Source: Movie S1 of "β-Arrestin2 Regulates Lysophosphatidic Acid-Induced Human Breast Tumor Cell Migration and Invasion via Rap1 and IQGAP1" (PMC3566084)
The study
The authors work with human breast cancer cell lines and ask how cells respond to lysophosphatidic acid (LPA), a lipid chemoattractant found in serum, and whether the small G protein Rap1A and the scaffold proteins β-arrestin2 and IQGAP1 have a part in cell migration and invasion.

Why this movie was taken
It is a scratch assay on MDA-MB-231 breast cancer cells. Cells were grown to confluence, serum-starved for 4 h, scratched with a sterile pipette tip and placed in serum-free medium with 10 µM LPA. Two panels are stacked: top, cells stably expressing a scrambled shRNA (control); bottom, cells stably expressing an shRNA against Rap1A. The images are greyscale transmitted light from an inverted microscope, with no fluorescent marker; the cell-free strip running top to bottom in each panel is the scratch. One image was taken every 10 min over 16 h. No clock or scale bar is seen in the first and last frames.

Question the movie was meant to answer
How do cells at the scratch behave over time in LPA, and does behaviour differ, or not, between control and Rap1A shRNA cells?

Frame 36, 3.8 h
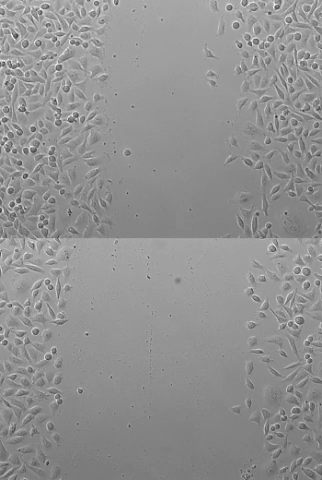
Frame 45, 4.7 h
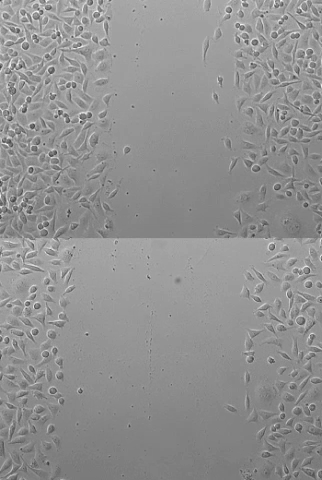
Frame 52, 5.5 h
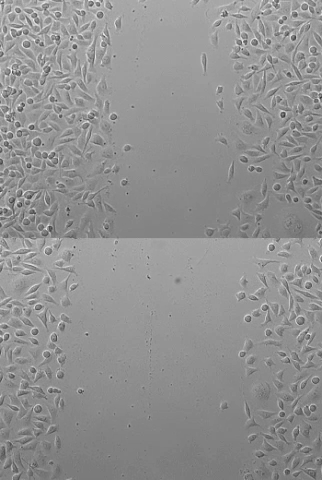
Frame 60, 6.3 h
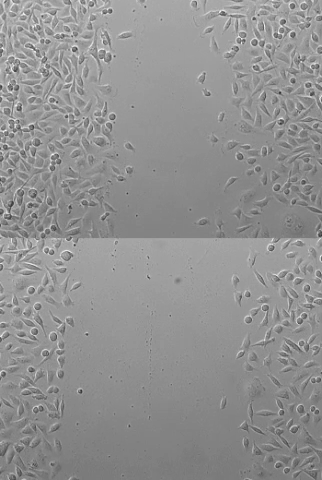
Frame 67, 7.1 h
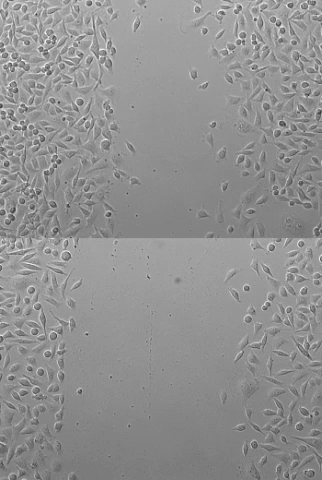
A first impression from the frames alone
A giant Rap1A-depleted cell creeps slowly and persistently from inside the border to its front, while the control giant stays put. Seen: across the sheets the large depleted cell is among or behind its neighbours at 3.7 h, lies at the edge by about 7-8.6 h, and is clearly ahead of most of the border at 13-16 h. It moves several rounded-cell diameters, always toward the gap. My notes said it 'barely moves' because each interval's step was small. The comparable control giant behind the right border shows little displacement. Around the depleted giant, ordinary depleted cells repeatedly extend, round and slip back. Inference: a large adhesive area may hold the front well enough to offset weaker adhesion control, so persistence rather than speed may be what depletion removes in small cells. The cell could also have lost the shRNA, or be polyploid or senescent. One cell per line cannot decide.

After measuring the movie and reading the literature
A giant cancer cell crawls steadily into the scratch
One of three large cells found in the Rap1A-depleted sheet crawls almost straight from behind the border to ahead of it over 16 hours; giant cells of this line are already known to move like this, and one of three large control cells also moves into the gap, so Rap1A need not be the reason.

Stains that could settle the cause (DNA, Rap1A, paxillin) do not exist for this movie, and there is no second field. What follows is therefore a description of one track with a likely explanation.

The first reader saw correctly. A pale, granular, very large cell inside the right border of the Rap1A-depleted sheet can be followed as one cell to the end. Its nucleus moves 93 pixels toward the gap, straightness 0.90, with no step back of more than a pixel at about 45-minute sampling, while the border beside it advances 39. It starts about 29 pixels behind, passes the edge at about 8 h and ends 23-25 ahead, slowing late. Drift is about 2 pixels. The control giant moves 12.

The reading built on that pair is not supported. I found three large cells in each panel. In the depleted sheet they moved 93, about 15-20 and about 27-29 pixels toward the gap; one of three overtook its border. In the control they moved 12, about -5 and about 46 pixels; one of three clearly advanced. Only two of the six were sized. All three depleted ones did move gapward, which leans the first reader's way, but six cells cannot test it.

Persistence is not singled out either. An ordinary small depleted cell moved 66 pixels at straightness 0.73 and stayed ahead of the giant. Automatic tracklets gave lower straightness and lower distance in depleted cells, but when I inspected the 14 longest, one was debris and about five had likely swaps, so these numbers are weak in both directions.

The source paper reports reduced closure, with no giants or persistence in the passages I read. Rap1A was only about halved in a heterogeneous population, so this cell's Rap1A is unknown. Figs 7 and 8A show large cells near scratch edges without Rap1A knockdown, in fixed images only.

The behaviour has a known counterpart. MDA-MB-231 polyploid giants are more persistent than normal cells (PMC6085392), and in scratch wounds most enter directionally while a subset stays stationary (PMC13455339). One mismatch remains: published giants are slower than ordinary cells, and this one, at about 6.7 px/h of path, was not slower than its small neighbour at about 5.9. Polyploidy is inferred from size.

Verdict: a real track of one cell, most likely a known kind of behaviour; any tie to Rap1A is untested.

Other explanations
1. Position and crowding (about 50% as a contributor, overlapping). For: sparser depleted sheet (texture cover 0.32 against 0.48 at frame 1); the control giant is deep behind its border at the image edge. Against: the control giant has a clear halo around it, and the control spread cell started at the edge and still stayed.
2. Weak or lost knockdown in this cell (about 15%). For: heterogeneous shRNA population, mean Rap1A only about halved (Fig 2B). Against: nothing measured; no per-cell marker.
3. Large adhesive area offsets Rap1A loss, so depletion removes persistence rather than speed (about 7%). For: 0.90 straightness against 0.73 for the neighbour and 0.24-0.69 for 8 usable automatic tracks; 3 of 3 large depleted cells moved gapward; tracklet straightness 0.39 depleted, 0.48 control (350 min). Against: tracklet net distance (9.1 against 13.9 px) and path (28 against 35 px over 3 h, right border) fall too, so persistence is not singled out; the small neighbour stays ahead of the giant; 2 of 3 large depleted cells did not overtake; 1 of 3 large control cells advanced. The tracklet figures on both sides are weak: roughly 6 of 14 inspected were debris or likely swaps. Adhesion and per-cell Rap1A were not measured.
4. Drift or identity swap of the giant (<3%): checks.
5. Pulled forward by a neighbour (<5%): the visible tether, frames 94-106, runs backwards and breaks.

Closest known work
Nearest opened: PMC13455339 (Cancer Lett 2026; passages): in MDA-MB-231 and HEY scratch wounds most giants enter directionally and a subset stays stationary. Same: line, assay, both behaviours. Differs: work on paclitaxel-derived daughter clones and autophagy, no Rap1A, no LPA.
PMC6085392 (Sci Rep 2018; passages): MDA-MB-231 polyploid giants are slower but more persistent and gain more net distance. Same: line, size class, persistence. Differs: random migration on collagen, no Rap1A; the giant here was not slower than its neighbours.
Left as new: one large cell doing this in a Rap1A-shRNA sheet in LPA.
PMC7604430 (PNAS 2020, vimentin and polyploid persistence): not open, title only.
PMC12374962 (paxillin, colorectal giant-cell daughters) and PMC3219194 (JAM-A, Rap1, MCF7): abstracts only.

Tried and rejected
Automatic tracklets as a fair comparison: checked by eye in a check, 1 of 14 was debris and about 5 were likely swaps, so the tracklet percentages of a check are no longer used as evidence for the giant's rank. Control border after about frame 100: mask filled the panel, discarded. Area masks merged with neighbours: discarded. Micrometre scale: Fig 3A's bar would give about 2.4 µm/px only if the field is the same, so results stay in pixels. Drift and identity swap: excluded for the giant. Literature search for Rap1 with giant cells: no match.

